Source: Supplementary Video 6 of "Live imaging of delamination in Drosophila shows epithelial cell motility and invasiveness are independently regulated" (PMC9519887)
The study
Border cells arise in the follicle-cell layer around the germline cells (oocyte and nurse cells) of the egg chamber, and normally leave that layer. The authors film cultured egg chambers of different genotypes to ask which cell properties leaving the layer requires.

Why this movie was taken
Slbo encodes a transcription factor that raises E-cadherin (gene shotgun, shg) in border cells. Here slbo1310 homozygous mutant border cells are forced to express E-cadherin (UAS-shg, slbo-gal4), as a rescue test. slbo-gal4 also drives cytoplasmic GFP (green); nuclei appear as GFP-free areas. The medium contains the dye FM4-64, presumably the magenta. Top: merge; bottom: apparently GFP alone, in grey. Confocal imaging, 63x objective, one time point every 2 min; printed clock 0 to 60 min. Anterior is left in the paper's figures and presumably here. Whether frames are single slices or projections is not stated; no scale is given.

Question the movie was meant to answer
When E-cadherin is supplied to slbo-mutant border cells, how do their shape, movement and position relative to the epithelial layer behave over time?

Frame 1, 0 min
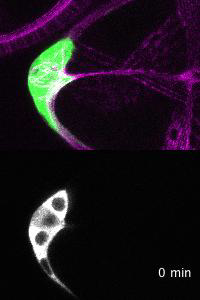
Border cells, at the front tip of the egg chamber, still form part of the follicle-cell layer enclosing the nurse cells. Normally, a pair of polar cells there secretes the JAK/STAT ligand Unpaired, which induces slbo in neighbouring follicle cells. Slbo raises E-cadherin, and the border cells leave the layer as a cluster around the polar cells, gripping nurse-cell membranes through E-cadherin as they squeeze toward the oocyte. Without slbo, this fails. Here the mutant cells receive E-cadherin back while the rest of the slbo programme stays missing, so the movie asks whether adhesion alone restores detachment.

At the start they have not detached. The GFP-expressing cells form a crescent that still makes up the anterior wall, its outer face continuing the chamber outline and its inner face moulded to the nurse cells. Three nuclei are visible in this view. The dimmer middle cell expresses less GFP and may be a polar cell, since these usually drive slbo-gal4 weakly. Behind the crescent, a weakly expressing, flattened follicle cell continues the layer. The group tapers to a short point where the FM4-64-marked nurse-cell boundary meets it, with only a faint wisp of GFP beyond: contact with the migration route, but no substantial protrusion yet.

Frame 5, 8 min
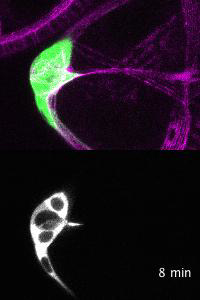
The group now puts a slender process into the gap between nurse cells while its body remains in the epithelial wall. The faint GFP wisp persists through 4 min, becomes a distinct spike at 6 min and is thicker and brighter by 8 min, following the FM4-64-marked nurse-cell boundary for slightly more than a nuclear diameter. Because the wisp already reached about as far, part of this may be a process entering the focal plane; the brightening does suggest cytoplasm filling it. In normal border cells, Rac-driven actin builds such protrusions toward oocyte signals, and E-cadherin grip on nurse cells stabilises them; the supplied E-cadherin probably helps here.

The GFP-poor centre also becomes larger and sharper, probably as weakly expressing polar cells come into focus, perhaps two, so my earlier single "middle cell" with one nucleus was too simple. The outer face still continues the chamber wall, and the group's edge remains joined to the flattened follicle cell on the chamber's flank: reaching has begun, detachment has not.

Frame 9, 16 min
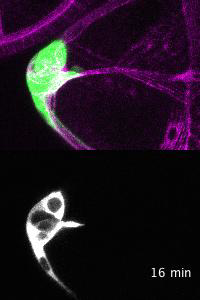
The border cells consolidate their protrusion but gain little lasting reach from it, and it does not yet pull the group out of the epithelium. The process roughly doubles in thickness, and its tip pushes about half a nuclear diameter farther along the FM4-64-marked boundary by 14 min, then falls back by 16 min almost to its 8 min position relative to the nurse cells. It still spans more than one and a half nuclear diameters, largely because the cell bodies have shifted outward behind it. Its persistence argues for a real process, although its narrow neck widens and thins between time points, so focus still contributes. Actin polymerisation probably drives the extension while the supplied E-cadherin grips the nurse-cell membranes; neither is imaged here.

The cell bodies gain no ground toward the oocyte. Their outer face still completes the anterior wall and moves outward by about a third of a nuclear diameter, perhaps through chamber movement, while the group's edge stays joined to the flattened follicle cell. Any traction is therefore not yet overcoming the epithelial attachments. A thin GFP-bright seam now divides the GFP-poor centre, supporting two polar cells. The border-cell nucleus beside them shrinks from view, most likely by leaving the focal plane as the cells shift or turn.

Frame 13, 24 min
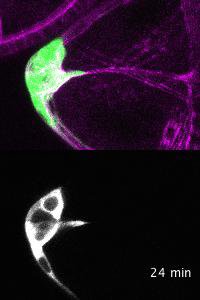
The border cells keep their hold between the nurse cells, but this still does not become forward movement of the group. The process lengthens only modestly, to about two nuclear diameters, and along the same FM4-64-marked boundary. Its GFP-filled cytoplasm becomes spindle-shaped by 20 min, brightest beyond a narrow neck, then dims by 24 min; cytoplasm may be shifting along the process, but part of it tilting out of focus is equally plausible.

The cell bodies do not follow. They still complete the anterior wall, moving slightly outward if anything, and the flattened follicle cell stays attached behind them. Extension and body advance are therefore uncoupled so far. Probably the process generates too little traction, or the epithelial attachments resist it; extra E-cadherin could strengthen those attachments as well as grip on nurse cells.

The border-cell nucleus beside the presumed polar cells reappears clearly at 18–20 min and then fades again, supporting a focal shift or slight cell turning as the cause of its earlier shrinkage.

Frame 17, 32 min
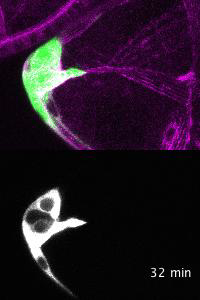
The border cells still hold a process between the nurse cells, but its outward growth has stalled: the tip stays at about the same place on the FM4-64-marked boundary, while the cell bodies remain in the anterior wall and drift slightly outward.

What changes is its apparent thickness. The process is a spindle nearly cut off from the bodies at 28 min, a thin spike at 30 min, then a broad arm at 32 min, continuous with the border cell between the polar cells and the flattened follicle cell. That cell therefore probably makes the process. Cytoplasm may be flowing in, but so abrupt a change, as the cell's nucleus drops from view and nurse-cell membranes look different, suggests mainly a new focal level. My earlier "slender process" and narrow neck were thus probably partial cuts through a thicker arm.

Even a substantial, well-rooted protrusion is not detaching the group, and the connection to the flattened cell on the flank persists. Epithelial attachments probably still resist its pull.

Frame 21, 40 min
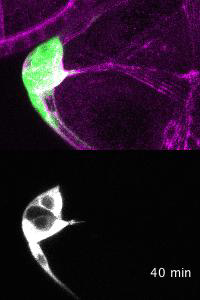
The border cells' protrusion thins and shortens in view, and nothing suggests it is pulling them free. The arm between the nurse cells stays broad at 34 min, thins abruptly to a filled base with a faint tip at 36 min, is a short bright spike at 38 min and a faint, beaded thread at 40 min. The well-filled part now ends at least half a nuclear diameter short of its 32 min position, and even the faint tip falls somewhat short, while the border cell at its base becomes fuller. Cytoplasm may be draining back as the arm retracts, leaving a thin strand still held to the nurse-cell membranes, perhaps by the supplied E-cadherin. Actin loss or myosin contraction could drive this, though neither is imaged.

A focal change or tilt is a strong alternative. The polar-cell outlines hardly change, but the flattened follicle cell's nucleus shrinks and fades over these same minutes and the FM4-64-marked membranes beside it look different, so the arm may be leaving the imaged plane too.

The outer face has not moved inward, and the group's edge still joins the flattened follicle cell. If the arm did pull, its traction has not detached the group.

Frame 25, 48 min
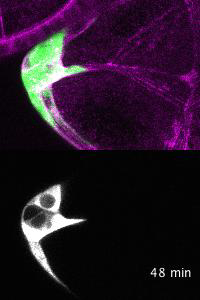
The border cell next to the polar cells regains its arm between the nurse cells, so any collapse was brief or only apparent. The beaded thread is a continuous, GFP-filled process by 42 min and stays so through 48 min, now a broad-based cone whose tip recovers most of the lost reach along the FM4-64-marked boundary without passing its earlier limit. Cytoplasm may have flowed back along a strand still gripping the nurse cells, perhaps with renewed actin assembly, or a tilted arm may have returned to focus. A focal change does contribute: the flattened follicle cell's nucleus is only a faint trace by 42 min and indistinct at 48 min, the other border cell's nucleus looks larger at 48 min, and nurse-cell membranes change.

The arm thus seems to change thickness and length behind a fixed limit rather than advance. The outer face still forms the anterior wall, and the polar cells keep their place within it. The flattened cell, although now more clearly demarcated by its dimmer GFP, remains joined at the group's edge. Supplied E-cadherin may support repeated or sustained contact with nurse cells, but that contact still does not produce detachment.

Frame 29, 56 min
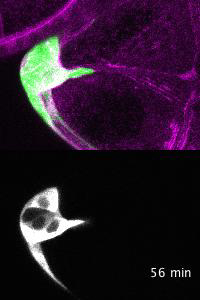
The border cells keep gripping the nurse-cell boundary without leaving the epithelium. The arm narrows and broadens between time points, but its main GFP-filled part ends at about the same place. By 56 min a faint wisp reaches slightly farther along the FM4-64-marked boundary; seen at only one time point, it could be a fine new extension or part of the tip coming into focus.

A GFP-poor oval, hinted at by 48 min, becomes clear at the arm's base by 54–56 min. It is probably the nucleus of a border cell that sends out the arm. The nucleus last seen beside the polar cells, around 28–30 min, lay about one nuclear diameter away, so either it has shifted toward the arm or a second border cell's nucleus has come into view; normal clusters hold four to six border cells (PMC10693066). The other border cell's nucleus vanishes by 52–54 min and returns by 56 min, so tilting or focal drift is at work, and this oval does not settle which cell makes the arm.

The outer face still forms the anterior wall with no inward movement, and the flattened follicle cell remains attached at the group's edge. Supplied E-cadherin probably helps hold the arm, yet its pull, if any, is not freeing the bodies.

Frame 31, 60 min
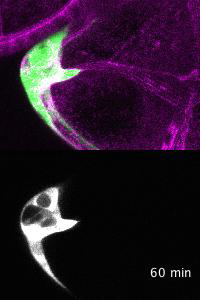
The border cells end the hour with a shorter reach and still inside the epithelium. The arm's slender outer part and faint wisp are lost by 58 min, leaving a broad-based cone that ends about half a nuclear diameter closer to the cell bodies at 58–60 min. Cytoplasm may have drawn back as the grip on nurse cells slipped. A tip leaving focus is also possible, since the other border cell's nucleus enlarges while the oval at the arm's base gets smaller at 58 min and reappears larger at 60 min, now nearer the polar cells. Either way, the wisp was not lasting growth, the reach is less fixed than I suggested, and no nucleus has moved into the arm.

The outer face still forms the anterior wall, the polar cells stay within it, and the flattened follicle cell remains joined at the group's edge. In this chamber, supplied E-cadherin is compatible with protrusion but does not restore detachment within 60 min. Probably other slbo-dependent changes are needed to release the epithelial attachments, although E-cadherin levels are not shown. Slower detachment is not excluded: in the study's wild-type movie, which may start at a different stage, the cluster was still beside the wall at 60 min and clear of it by about 95 min.

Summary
Border cells normally use E-cadherin, raised by Slbo, to grip nurse cells as they leave the follicle layer. Here slbo-mutant border cells receive E-cadherin while the rest of the slbo programme is missing.

At 0 min the group forms the front wall of the chamber around two presumed polar cells, with only a faint wisp of GFP between the nurse cells. From 6 to 14 min a border cell fills a process along the FM4-64-marked nurse-cell boundary. Its tip is at its farthest by 14–20 min and never passes that limit clearly; later length, about two nuclear diameters, owes something to the bodies moving outward. The arm is broad at 32 min, a shorter beaded thread at 40 min, broad-based again by 48 min and shorter at 60 min. Focal changes contribute, so how far it truly collapsed and refilled is uncertain.

The cell bodies never follow. Their outer face remains in the wall and moves outward by about two thirds of a nuclear diameter, mostly in the first half hour, and the flattened follicle cell on the flank stays joined. Actin probably builds the arm, while epithelial attachments probably resist any traction; neither was imaged.

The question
With E-cadherin supplied, the border cells extend and sustain a protrusion between nurse cells, but their bodies make no inward progress and stay in the epithelial layer for the full hour. The arm changes width and length; the group keeps its crescent shape and the order of its cells.

The movie answers clearly for this chamber: comparing 0, 16, 32, 48 and 60 min shows protrusion without detachment. The study's unrescued slbo-mutant movie shows no comparable protrusion in 60 min, so E-cadherin probably enables it, but that compares one chamber of each. Detachment is only partly tested: the study's wild-type cluster was still beside the wall at 60 min and clear by about 95 min, staging may differ, and E-cadherin level and location are not shown. Other work finds that raised E-cadherin is needed for detachment (PMC6375579); here it was not enough within the hour.

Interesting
1. The only clear arm comes from the side of the group between the polar cells and flattened cell; the other strongly GFP-expressing border cell sends none between the nurse cells in view. Leader-like polarity may persist without slbo, or this cell may simply have access to the nurse-cell gap. Moderately sure; test with full volumes, a Rac activity sensor and guidance-receptor inhibition.

2. The arm thickens, thins, shortens and recovers behind a limit reached by 14–20 min, and no nucleus enters it. The wild-type arm also thins to a narrow-necked spindle before its cluster leaves, so this need not be a mutant defect. Contractile cycles around a strand anchored to nurse cells could explain it, or tilting. Low confidence; test with volumes imaging F-actin, myosin and E-cadherin, then sever the arm by laser and measure recoil.

3. The group's outer face stays broad and the polar cells lie just beneath it. The border cells may fail to release their basal surface or neighbours; in normal clusters, myosin contraction at the rear helps delamination (PMC10693066). Sure of the persistence, unsure of the cause; label basement membrane, integrin, myosin and junctions, then cut the flank contacts to see whether the bodies advance.

